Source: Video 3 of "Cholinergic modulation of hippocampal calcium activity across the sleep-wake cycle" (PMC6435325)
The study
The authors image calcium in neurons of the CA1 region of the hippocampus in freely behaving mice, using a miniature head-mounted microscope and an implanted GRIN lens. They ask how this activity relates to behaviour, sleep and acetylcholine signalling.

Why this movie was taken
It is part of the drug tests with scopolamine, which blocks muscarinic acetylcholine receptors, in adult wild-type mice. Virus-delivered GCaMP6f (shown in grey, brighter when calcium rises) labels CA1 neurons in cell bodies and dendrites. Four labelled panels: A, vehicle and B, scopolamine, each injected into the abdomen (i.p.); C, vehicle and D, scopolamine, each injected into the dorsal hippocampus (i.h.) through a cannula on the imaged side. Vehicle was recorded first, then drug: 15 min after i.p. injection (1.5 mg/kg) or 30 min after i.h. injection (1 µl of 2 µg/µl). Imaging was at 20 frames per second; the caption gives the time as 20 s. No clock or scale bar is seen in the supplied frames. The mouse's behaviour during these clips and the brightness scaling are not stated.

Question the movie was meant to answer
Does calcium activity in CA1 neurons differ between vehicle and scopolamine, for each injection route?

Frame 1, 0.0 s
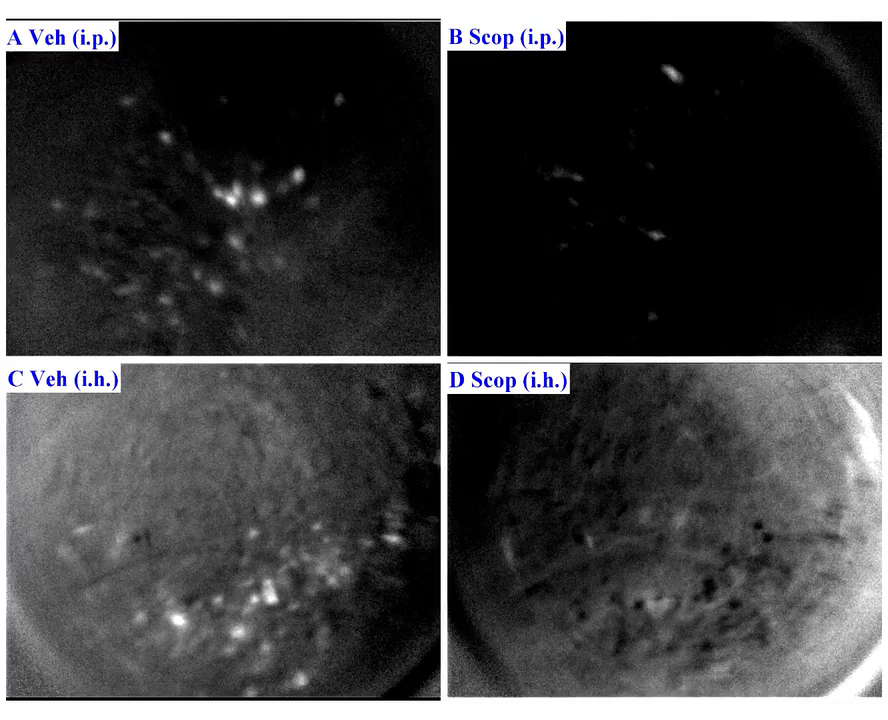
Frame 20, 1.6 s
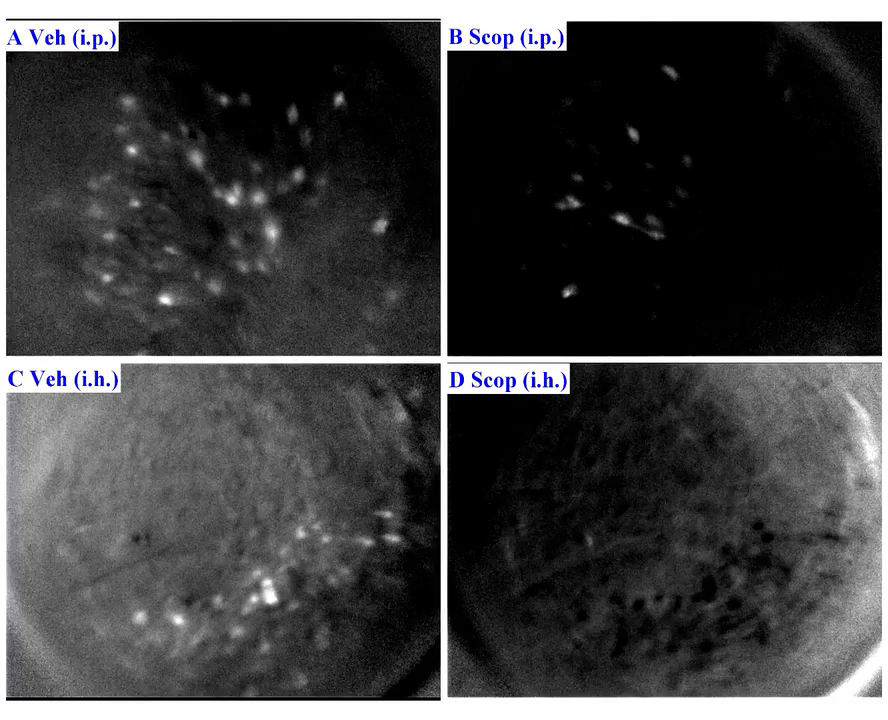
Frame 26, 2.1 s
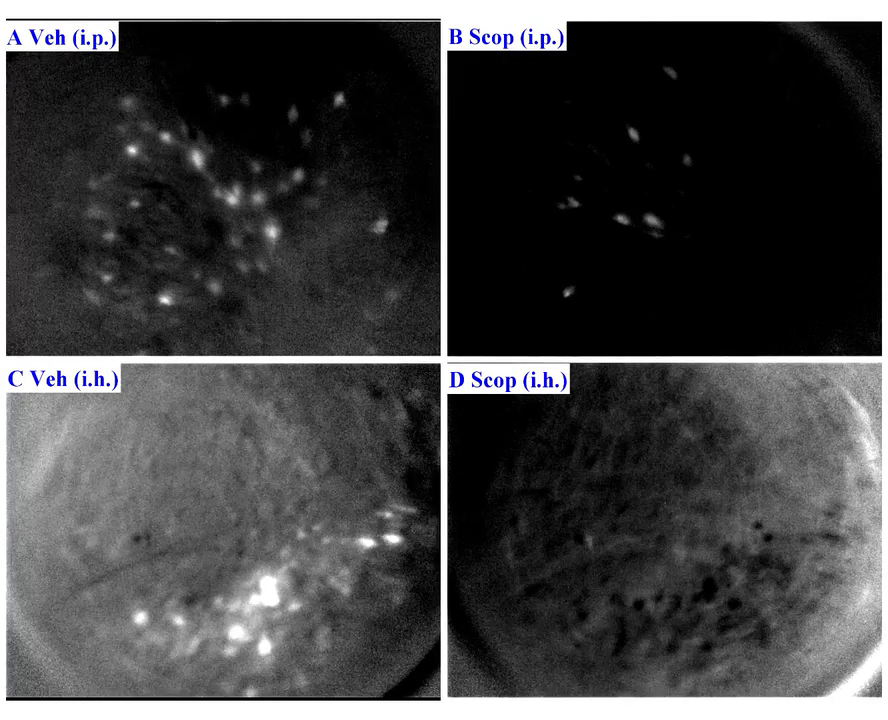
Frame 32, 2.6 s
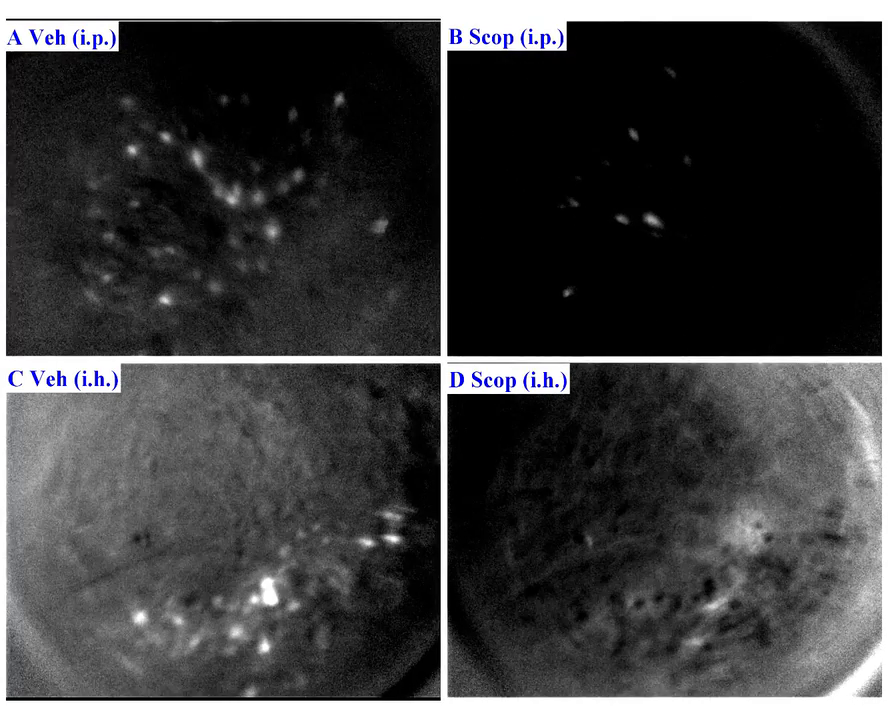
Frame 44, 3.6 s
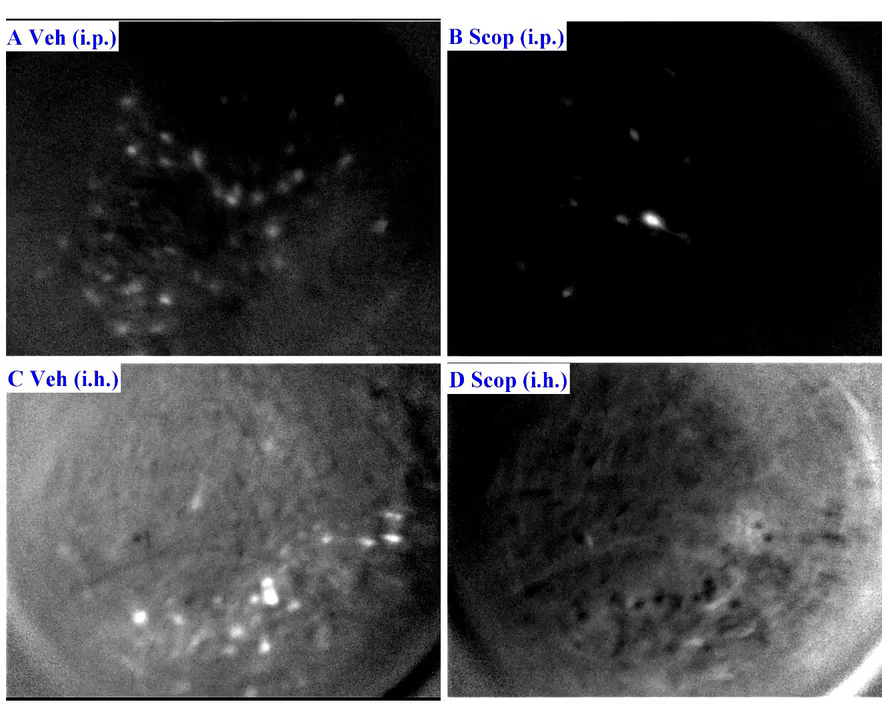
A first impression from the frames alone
Band neurons take turns holding calcium for seconds, as in a slow sequence. Seen: the stacked pair in the core dominates until about 6 s. Its neighbour then strengthens, dominates from about 8 to 14 s and dims by 15.7 s. A soma toward the field edge is very bright from about 8 to 12.7 s, a field-edge cell from 12.6 s, a bottom soma around 13-15 s and a flank soma near 16-16.6 s. Established: GCaMP6f decays in well under a few seconds, so such long holds need continued spiking, and CA1 place or time cells hold fields for seconds in sequence. Inference: the notes describe activity changing hands, but the order and long dwell could be a behavioural sequence. Saturation may exaggerate dwell.

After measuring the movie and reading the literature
Cells light for seconds, with no detectable sequence
In one 20-second clip of a mouse's hippocampus different neurons are brightest at different moments, but we found no sign of an ordered sequence in 48 measured spots, and most of the longest glows shrink when overexposed pixels are left out.

A sequence claim needs the same order over repeated passes. That cannot be tested: the clip is one 20 s stretch without a position record. What follows concerns 48 bright spots in one panel.

The brightness changes are real. Panel C has 80 distinct images, steady to 0.6 px. All 6 named cells checked are brighter inside the described window than outside. They do not simply take turns: the neighbour and the edge soma rise together (r = 0.84), and the brightest core cell changes as often as after random time shifts.

Sorting cells by peak time always makes a diagonal. Its sharpness proved useless as a test, because a planted sequence was missed too. Two tests that find planted cases are negative: peak times are not evenly tiled, in all 48 spots or in the 27 with little clipping, and no pattern repeats. Onset order in the first half does not predict the second (32 cells, p = 0.35), and peaks do not march across tissue. An uneven sequence in a single pass remains possible.

The reader argued that long holds need continued spiking. Here selected declines have a median time constant of 1.9 s, and the paper's mean event falls more slowly, about 6 s by eye. With 1.9 s, permuted inputs predict 10.3 holds of 3 s or more; 11 of 48 were seen. The agreement depends on this value: 1.0 s predicts too few and 3-6.4 s too many. Four of 48 spots held 8 s or more, beyond that null. When only never-clipped flank pixels were used, three of these four fell to 2.3-4.5 s and one stayed at 10.9 s. The reader's caution about saturation was right for most. Repeated activity in the remaining cell is likely, but spikes were not measured.

Other results go against full independence: detrended traces show more positive and more negative pairs than chance, and the population differs slightly more than expected after 15 s. Slow drift of the active group is therefore possible; its cause is untested.

Holds of 3 s or more occur in 12 of 12 panels, before clipping correction. The paper already plots staggered slow transients in i.h. vehicle neurons during quiet wakefulness (Fig. 4M, N), without analysing order in the passages read. Its behaviour supplements concern i.p. injection. CA1 time cells are known from trained tasks.

This is most likely ordinary CA1 activity. Playback speed is unverified, because no clock is shown.

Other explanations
1. Behaviour-locked place or time-cell sequence (about 7%). For: such CA1 sequences are established; windows differ between cells. Against: tiling and repeat tests, both shown able to find a planted case, are negative. The paper's i.h. data are quiet wakefulness, mean 0.14-0.95 cm/s after vehicle, though this clip's state is not stated. An uneven or sparse sequence in one pass is not excluded.
2. Slow drift of the active group without fixed order (about 25%; overlaps the best explanation). For: population similarity at 15 s is -0.25 (null -0.23 to -0.04); detrended pair correlations exceed null. Against: similarity lies within null at 3, 5 and 7 s; a slow trend or bleaching could give it.
3. Sustained or repeated firing in single cells (likely in some; about 50% for cell 17). For: the hold lasts 10.9 s in unclipped flank pixels, with 3 onsets inside it. Against: 3 of 4 longest holds collapse without clipped pixels; spikes not measured.
4. Inhibitory handover between neighbours (about 3%). For: with local background, negative pairs exceed the circular null (0.172 vs 0.144, p<0.01) and are commonest under 30 px. Against: not phase-randomised surrogates (p = 0.60); with global background negative pairs fall below null (0.119 vs 0.129) and are rarest under 30 px, and positive pairs are in excess (0.211 vs 0.16).
5. Motion, focus or flash (under 5%): drift at most 0.6 px, different cells change at different times.
6. Time-compressed playback (cannot tell): decays here (1.9 s) are shorter than the published mean event (about 6 s), and there is no clock.

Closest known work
Nearest: PMC6435325 (source, opened): the same kind of i.h. vehicle recordings plots staggered slow transients (Fig. 4M). Left as new: only the absence of detectable order in one clip and one unclipped long hold.
PMC6836444 (opened in passages): CA1 GCaMP6f miniscope at 20 Hz, time-cell activity in a 10 s nose-poke; there a task defines the interval, here none is known.
PMC10781645 (opened in passages): minute-scale sequences in entorhinal cortex, tested against shuffles over repeats; notes that CA1 sequences are more coupled to behaviour and involve few cells. Region and recording length differ.
PMC4221229 (opened in passages): drug effects on CA1 somatic calcium by miniscope; no sequence in the passages read.
PMC3964823, PMC12588557 (abstracts only): CA1 sequences bridging trained intervals.

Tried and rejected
Diagonal sharpness (0.305 vs 0.303): withdrawn as evidence, because a planted sequence is not detected either. Local negative correlation: depends on background and surrogate. First decay estimate favoured fast falls, replaced by a looser rule that still selects clean declines. March along the band: none. In a check several panels have more co-activity than shifted traces (5 of 12 with p<0.05: i.p. vehicle and scopolamine of Video 3, REST, SWS, i.p. vehicle of Video 2), and Scop i.h. has lower mean correlation (-0.03, p = 0.01); panel C has neither, and these were not followed up. Limits: 80 samples, ROIs picked for high variance, neighbours may share light, non-stationary traces, many tests without correction.

